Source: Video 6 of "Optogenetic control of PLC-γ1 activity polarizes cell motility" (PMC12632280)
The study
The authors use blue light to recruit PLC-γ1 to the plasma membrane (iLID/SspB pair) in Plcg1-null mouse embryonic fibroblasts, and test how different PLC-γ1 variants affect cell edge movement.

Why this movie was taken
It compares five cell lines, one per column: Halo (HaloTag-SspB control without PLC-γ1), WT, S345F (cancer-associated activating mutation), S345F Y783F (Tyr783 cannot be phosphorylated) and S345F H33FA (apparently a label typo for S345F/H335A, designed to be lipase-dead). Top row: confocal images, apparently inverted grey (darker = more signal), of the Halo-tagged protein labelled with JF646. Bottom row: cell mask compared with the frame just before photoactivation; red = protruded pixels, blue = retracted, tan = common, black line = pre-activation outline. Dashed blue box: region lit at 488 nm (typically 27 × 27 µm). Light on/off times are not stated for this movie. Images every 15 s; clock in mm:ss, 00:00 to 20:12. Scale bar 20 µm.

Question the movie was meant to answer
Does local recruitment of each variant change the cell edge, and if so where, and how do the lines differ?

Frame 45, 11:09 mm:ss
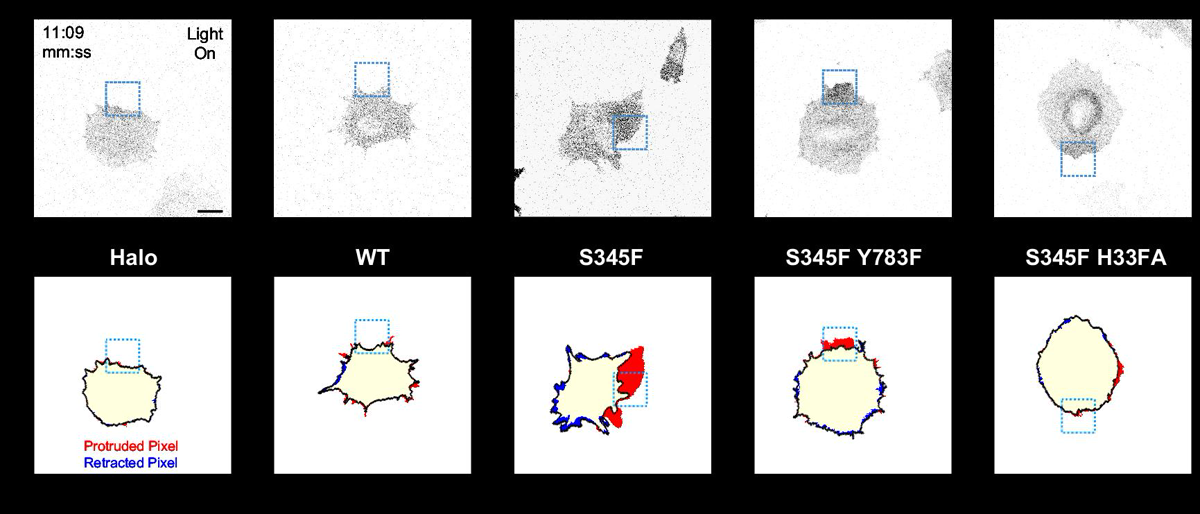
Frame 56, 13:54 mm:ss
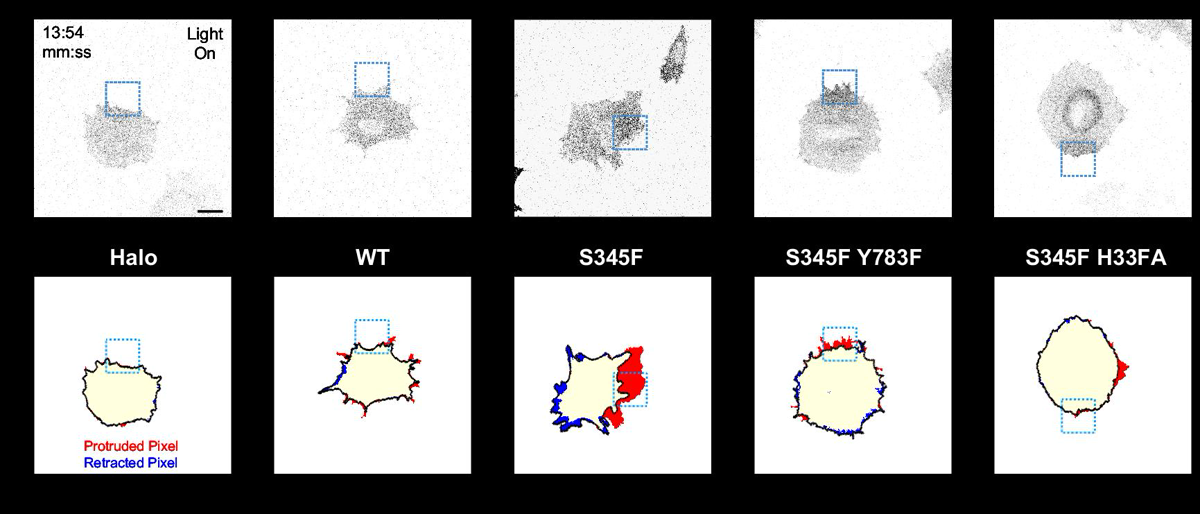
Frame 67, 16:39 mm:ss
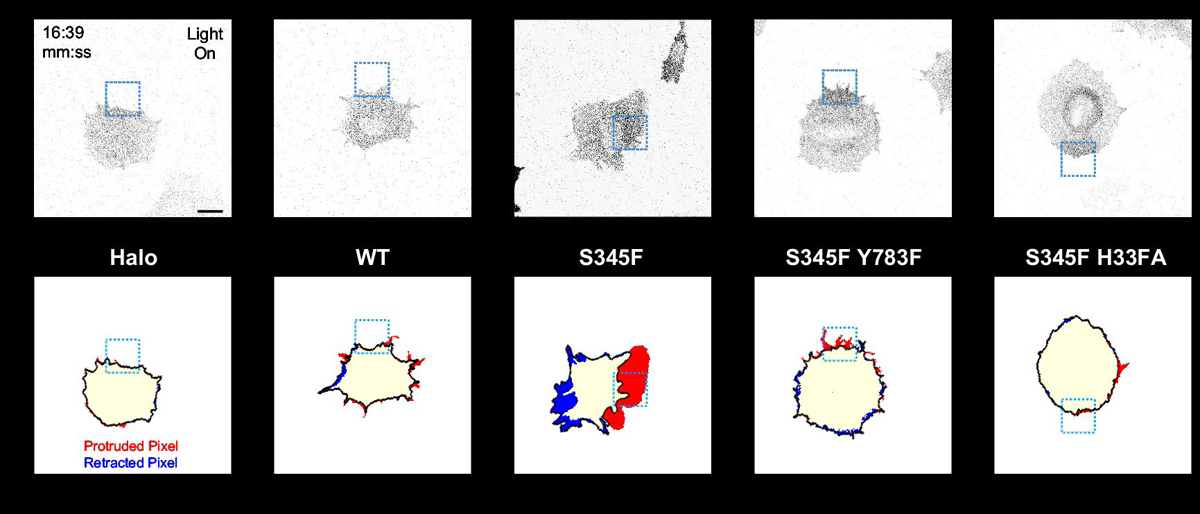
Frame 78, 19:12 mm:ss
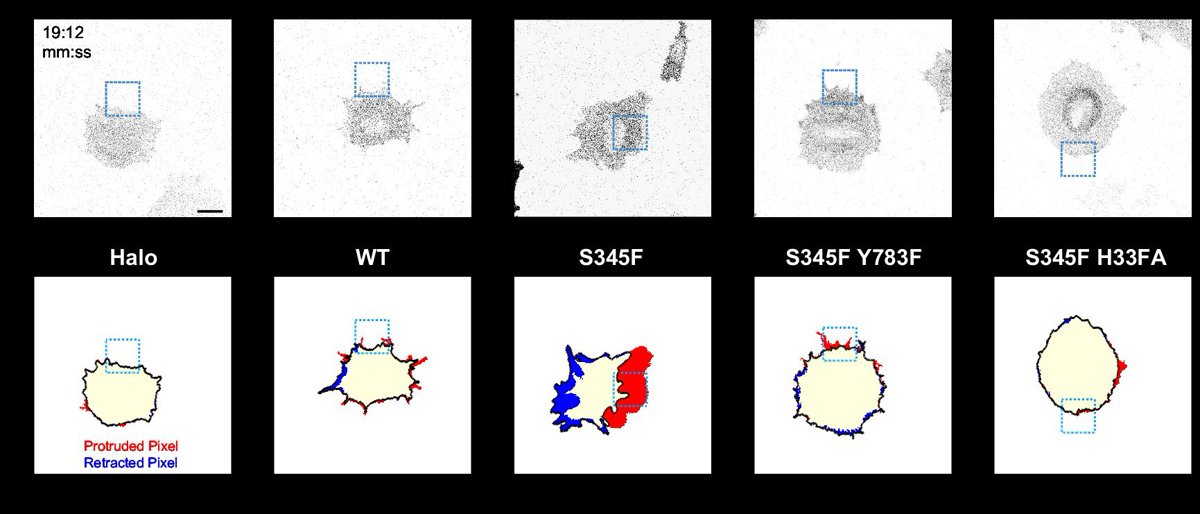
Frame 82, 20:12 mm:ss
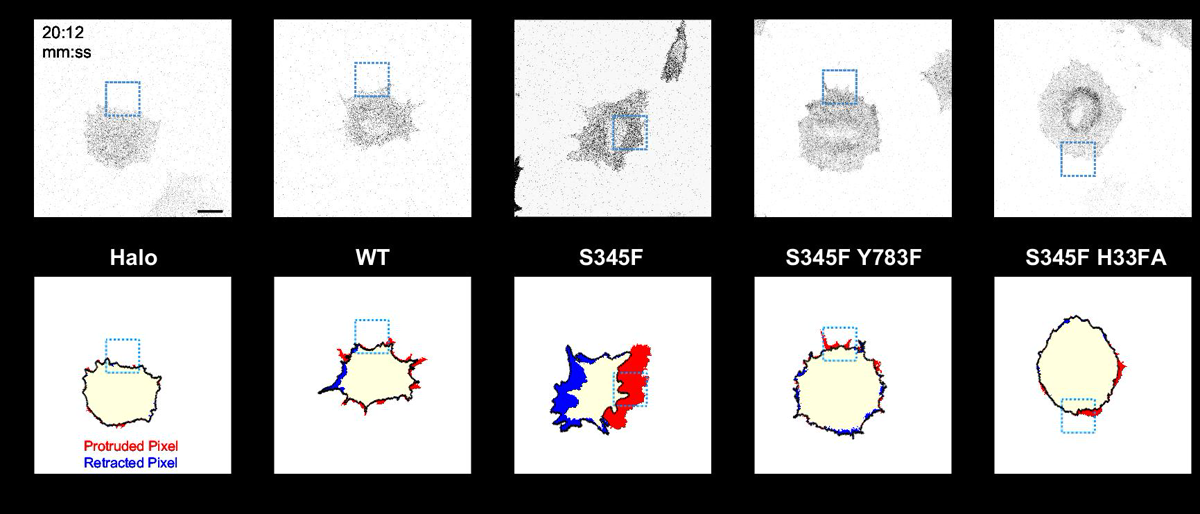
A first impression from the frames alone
The rear keeps retracting for two and a half minutes after light-off, while the front stalls. Seen: the notes measure rear loss rising from about 510 to 710 µm² after light-off, while the front at 20:12 is slightly smaller than before and the boxed signal has fallen. The rear is also jagged with spikes, whereas it was a fairly straight margin around 15:39 to 16:09. Known: iLID releases within tens of seconds. Inference: the rear programme outlives recruitment, so rear contraction may hold a memory of the stimulus (myosin activation, calcium, failed adhesions) separate from front protrusion. Residual recruitment and the cell's movement before light are alternatives.

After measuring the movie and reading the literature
Cell rear keeps retracting after activating light stops
When blue light that had pulled an overactive signalling enzyme to one side of a cell is switched off, the front soon stops advancing but the back goes on pulling in for about two and a half minutes (seen to some degree in all 6 switch-offs of 5 cells); the paper's own graphs already show this, and they also show much of the enzyme still on the membrane at that time.

The first reader saw that the back of the S345F cell keeps pulling in after the blue light stops, while the front stalls. That is seen. In two and a half minutes of darkness the back half went from -603 to -769 µm², with no loss before light, while the front changed from +105 to -8 µm² per minute. Raw fluorescence in the vacated area drops close to background while adjacent cytoplasm stays, so this is not a thresholding effect. The WT, Y783F and H335A cells, one each, show a flat rear.

Three measurements narrow it. The steep collapse came before light-off, about 15:24 to 16:54, followed by a pause and a second loss at a neighbouring shoulder. In the authors' 90° rear wedge the dark-phase loss is only about 40 µm². And the dark rate lies within the range seen during light.

Across 6 light-off events in 5 S345F cells, back-half loss continues in 6 of 6, weakly in 2. It stays at or above the light-period average in 4 of 6, but leaves the cell's own light-phase range in only one, movie 4. The front recedes or stalls promptly in 5 of 6. Where the dark phase lasted 5 min, rear loss had stopped in movie 1 and slowed in the first movie 2 exposure, but continued in the second. The paper already plots the behaviour for whole cohorts in Figures 4E/F, 5E/F and 7D/E and does not comment on it in the text read.

The interpretation, that the rear outlives recruitment and so holds a memory, is only partly supported. The decisive test, rear motion after the enzyme has left, cannot be run: Figure S6 shows S345F leaving slowly and still enriched at the end, and in this one cell the box signal is unchanged for about a minute and stays raised. The rear outlasts the light, not demonstrably the enzyme. What stands is that front and rear respond differently to the same decline, which a single shared decay does not explain. Rear retraction is mostly blocked by PKC inhibition or calcium chelation, but the drugs were present throughout, so upkeep is untested.

The most economical account, inferred, is a slow downstream rear response running down while signalling decays; stepwise detachment may contribute. Front-driven activation of a distant contractile back is known in other cells, and responses to brief stimulation have been studied in neutrophils. Nothing in the observation is new beyond pointing it out. Figures 1, 6 and S1-S5 were not opened as images.

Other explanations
(a) Rear memory, a self-sustained state outlasting PLC-γ1 signalling: about 10%. For: front and rear separate in 5 of 6 events; movie 4 speeds up. Against: recruitment is not gone; rear stopped (movie 1) or slowed (movie 2 first) after 2.5 min. The needed test, rear motion after recruitment has fully decayed, cannot be run on these movies. Drugs were present throughout, so they test initiation, not upkeep; and the BAPTA-AM cohort mean rear still falls slightly (Fig 5F).
(b) Mechanical lag or stepwise adhesion failure: about 20%, overlapping with the best explanation. For: burst, pause, second burst at a neighbouring shoulder, spikes left behind (1 cell). Against: adhesions were not imaged.
(c) Pre-existing drift: about 3%. Against: back-half slope before light within ±3 µm²/min in 5 of 6 events (movie 2 first was +23, i.e. gaining), and back-half loss opposite the box in 6 of 6. An unlit S345F cell over 20 min was not available.
(d) Segmentation, bleaching or focus artefact: about 2%. Against: local raw signal drop (main movie only).
The reader's premise of release within tens of seconds is near the Halo value but not S345F.

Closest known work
PMC12632280 (opened): nearest, the source itself; the same post-light rear loss and front stall as cohort means. Left as new: nothing in the observation; only pointing it out, the stepwise pattern in 1 cell, and the per-event counts.
PMC13279283 (opened, passages only): Rac protrusion raises membrane tension and activates Rho at the opposite pole; model with transient and persistent polarity. Same: a stimulated front drives a distant back. Differs: HL-60 and T cells, no PLC-γ1, no dark-phase rear retraction in the passages read.
PMC8595366 (opened, passages only): brief optogenetic receptor stimulation in HL60; 6% reversed, stronger transient responses reverted; myosin/RhoA rear and directional memory discussed. Differs: neutrophils and stimulation at the rear.
PMC13225428 (published JCB version): not in the open collection, may discuss this.
PMC10553818: seen in search only.

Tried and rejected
First mask attempts failed (wrong component or crop); their rear and side numbers are discarded. In a check box sizes were wrong for main S345F, movie 4 DMSO and movie 1 P867R, and sector angles for movie 2 second; a check redid all S345F untreated cells with fixed boxes, and P867R is not used. Rejected: mask artefact, drift before light, and the idea that retraction began or necessarily sped up at light-off. Not possible here: dark-phase reporters, inhibitor at light-off, unlit S345F cell, per-cell recruitment against rear speed across replicates (not measured), remaining supplement images.

